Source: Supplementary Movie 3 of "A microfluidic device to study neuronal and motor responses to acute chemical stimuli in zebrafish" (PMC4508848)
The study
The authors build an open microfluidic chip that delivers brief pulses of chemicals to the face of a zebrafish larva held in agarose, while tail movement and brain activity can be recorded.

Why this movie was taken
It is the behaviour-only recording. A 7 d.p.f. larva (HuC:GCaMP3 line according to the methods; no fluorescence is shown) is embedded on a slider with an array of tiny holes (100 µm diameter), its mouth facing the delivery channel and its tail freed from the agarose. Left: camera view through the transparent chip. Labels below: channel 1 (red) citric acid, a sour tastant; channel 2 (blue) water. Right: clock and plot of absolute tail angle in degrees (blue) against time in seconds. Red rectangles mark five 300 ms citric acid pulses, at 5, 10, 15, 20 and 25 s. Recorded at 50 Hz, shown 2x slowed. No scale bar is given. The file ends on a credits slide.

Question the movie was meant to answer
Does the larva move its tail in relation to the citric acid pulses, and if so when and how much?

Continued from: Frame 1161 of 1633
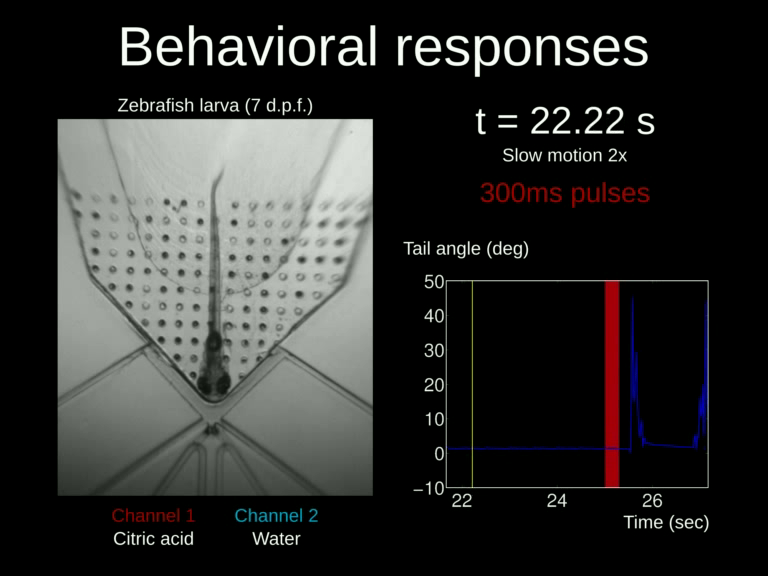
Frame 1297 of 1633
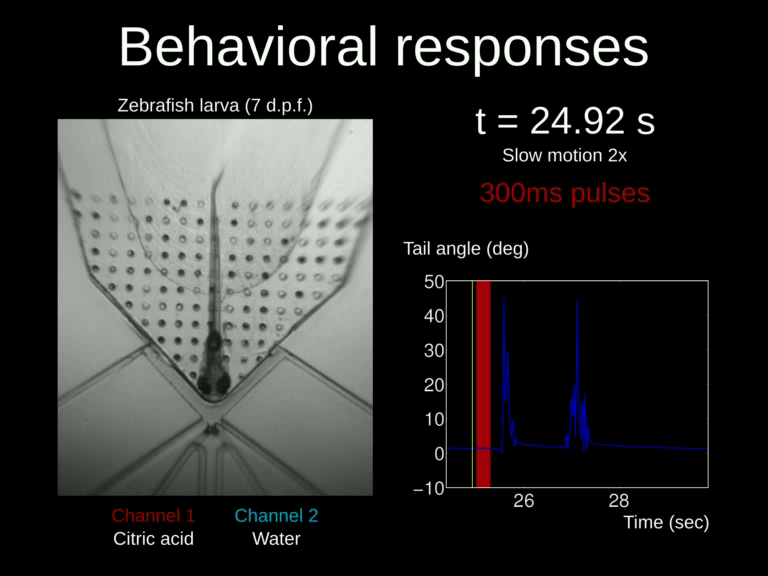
The larva's motor circuit stays silent for the whole gap before the fifth pulse: from 22.22 to 24.92 s the tail keeps its resting posture and the trace is flat at just over 1°. After four pulses spaced 5 s apart, it still makes no visible anticipatory movement 0.08 s before the next one. The quiet also means the coming response will again start from rest. The baseline has crept up from about 0° at the start, probably because tail posture or tissue has settled slightly rather than because of ongoing spinal drive.

The plot ahead now shows the whole late bout: it builds from about 26.9 s, peaks near 44° at 27.1 s and falls through peaks of about 17° to end by 27.4 s. The spinal circuit can thus produce acid-sized bends nearly 2 s after a pulse, so size alone does not identify the direct response; its repeated timing is stronger evidence. The trace then stays quiet to nearly 30 s, which argues against prolonged arousal.

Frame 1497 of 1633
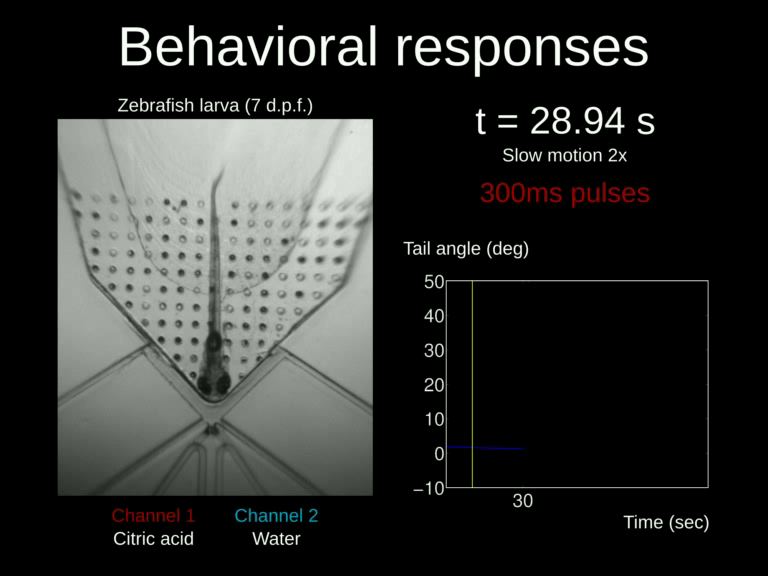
The larva's motor circuit has answered the fifth acid pulse with its strongest bend, then fired a second bout and returned to rest. At 25.58 s, near the roughly 46° peak and about 0.28 s after the acid shuts off, the free tail is bent to the same side as in all four earlier acid bouts, so the bias persists. By 26.24 s it is back in its resting posture. The late bout begins at 26.90 s and builds to about 44°; at 27.14 s, near that peak, the tail is thrown to the same side again, and at 27.26 s it swings back slightly past its resting line. By 27.56 s it is at rest, with a 2-3° offset fading. The late bout thus shares the direction and size of the acid bouts, which fits a repeat of the same turning command but also a standing left-right bias of this fish.

All five pulses are thus followed by a brief bout of about 35-46°. In a free larva, such a bend would probably turn it away from acid, which young zebrafish avoid by reacting as soon as they sense it (PMC9541871). Without water-only pulses, though, acid sensing remains likely rather than proven.

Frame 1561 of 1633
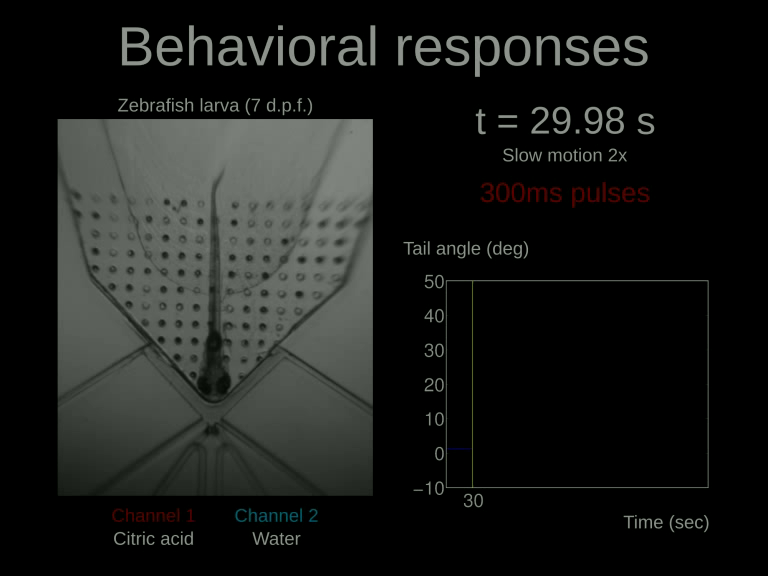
The larva's motor circuit stays at rest to the end of the record: from 28.94 to 29.98 s the tail holds its resting posture and the trace settles from about 1.5° to just over 1°, with no further bout. The darkening at the end is a video fade, not a change in the fish. The residual offset is probably passive settling or a slight change in resting tone.

The record stops before about 30.5 s, so it cannot show whether the larva stays still when an expected pulse is omitted. An internal 5 s rhythm is unlikely, however, because no strong bout occurred in the 5 s before the first acid pulse.

The movie therefore answers its question for this one fish: each pulse is followed by a brief, strong tail bout, with occasional later bouts. Which sensory cells start it, and whether acid rather than flow change is sufficient, would need water-only pulses and neural recording.

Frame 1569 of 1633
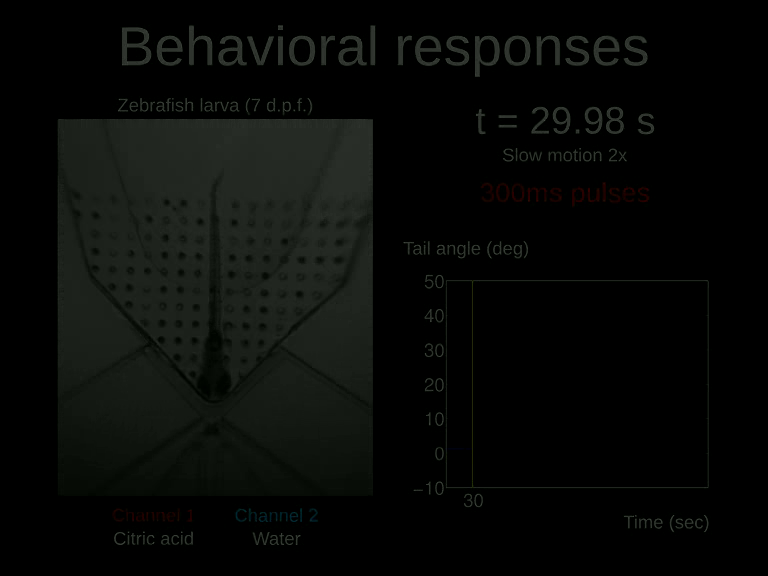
The larva shows nothing new here: the clock stays at 29.98 s and the tail keeps the same resting posture while the picture fades out, so this is the last recorded moment held on screen. The stillness in this interval therefore cannot be counted as extra quiet time for the motor circuit. Its last observed state is rest, with the trace just above 1°, about 2.6 s after the late bout ended.

That ending shows that the spinal circuit can return to rest after two strong bouts in quick succession. It does not show that the sensory neurons or hindbrain have also returned to baseline, because lingering activity below the threshold for movement would be invisible in a tail recording.

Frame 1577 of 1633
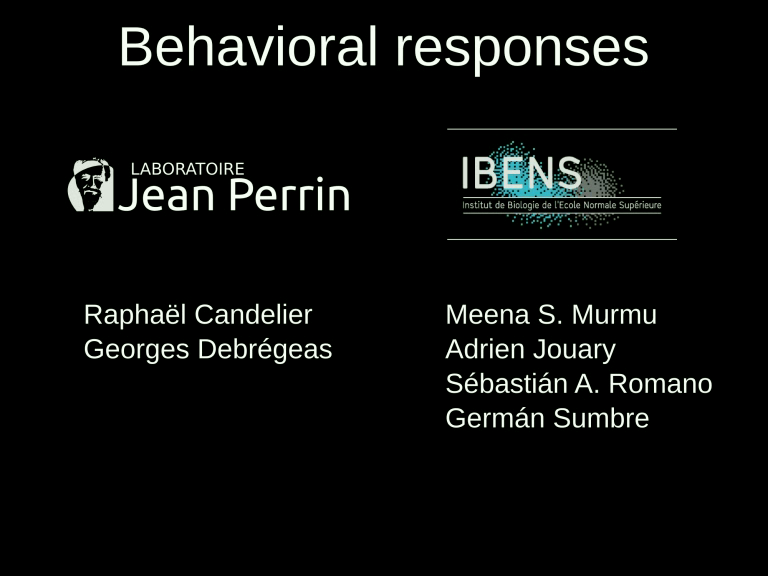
The larva is no longer being observed: its last recorded state is the resting tail at 29.98 s, and the movie has moved to its credits, so this interval adds nothing about the motor circuit.

What stands for this one fish is a delayed, all-or-little response. The tail stayed still during all five acid pulses, then bent by about 35-46° starting roughly 0.5-0.75 s after each onset, against 5° or less before any acid. That pattern probably reflects a hindbrain command recruiting the spinal circuit once sensory drive crosses a threshold. Later bouts after only the third and fifth pulses suggest that any drive left behind seldom reaches it again. The sensory cells and brain activity in between were not recorded here, so the threshold remains an inference from tail movement.

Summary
The larva works as a sensorimotor chain. From other work, chemosensory and trigeminal neurons in the face signal to the hindbrain, which can recruit spinal circuits that contract the axial muscle. This movie records only the last step, the tail.

Before any acid, the larva made four weak movements of about 5° or less between 1.4 and 4.4 s, probably spontaneous. It then stayed still during all five 300 ms pulses. After each, it produced a brief bout, starting near 5.5, 10.55, 15.75, 20.6 and 25.55 s and peaking at about 44, 35, 43, 41 and 46°. Each bout lasted roughly 0.3-0.4 s and was followed by rest, while a small offset toward the side of the bend faded slowly, probably as tissue or muscle tone settled. Later bouts without a new pulse began near 17.0 s (about 10°) and 26.9 s (about 44°). Acid transport probably takes little of the delay: in the companion dye recording the stream reached the face about 32 ms after the valve opened and left about 17 ms after it closed. Sensory transduction and central processing probably fill the rest, but their shares cannot be separated here.

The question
Yes: in this fish, all five pulses are followed by a tail bout of about 35-46°, beginning 0.5-0.75 s after pulse onset and always after the acid shuts off. The movie answers when and how much clearly. Frames 361, 613, 845, 1105 and 1497 cover the bouts; frames 309, 821 and 1073 show stillness during or just after pulses; frame 1 shows the weak baseline. It answers only partly whether acid is the cause. The repeated timing makes chance unlikely, and the companion brain recording also shows tail bends after each of five acid pulses, with neuronal activity rising each time. However, neither recording has water-only pulses, and the dye recordings leave the tail out of view, so a delayed response to changed flow remains possible. One fish and five pulses in this movie also cannot establish how general the response is.

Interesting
1. The large bends in all five acid bouts, and in both late bouts, go to the same side, away from the one the tail tip curls toward at rest. Two of the weak movements before acid lean that way too, while the one at 4.4 s is more balanced. This could be a turn command, a left-right bias of the fish or its mounting, or uneven delivery. Individual turning biases are known in larvae searching for light (PMC8685292). I am confident of the direction but unsure of the cause, because 50 Hz can miss opposite beats. Faster imaging, with the acid side swapped and more fish, would test it.

2. Late bouts begin about 1.6 s after acid offset, following only pulses three and five, and both build gradually, whereas bouts four and five open with their largest peak. They could be a second swim driven by lingering arousal; residual acid is less likely given the fast dye washout, unless some is trapped in the mouth or nostrils. In the companion brain recording, the tail first bends about 2.5 s after the fifth pulse begins although neuronal activity rises earlier, so long central delays are possible. Confidence is low, with two cases. Many pulses with hindbrain calcium imaging would help.

3. Weak spontaneous movements almost vanish after the first acid bout. This could mean suppressed motor drive, or simply settling over time. Confidence is low to moderate. Long recordings before stimulation, and a matched fish given no pulses, would separate these.

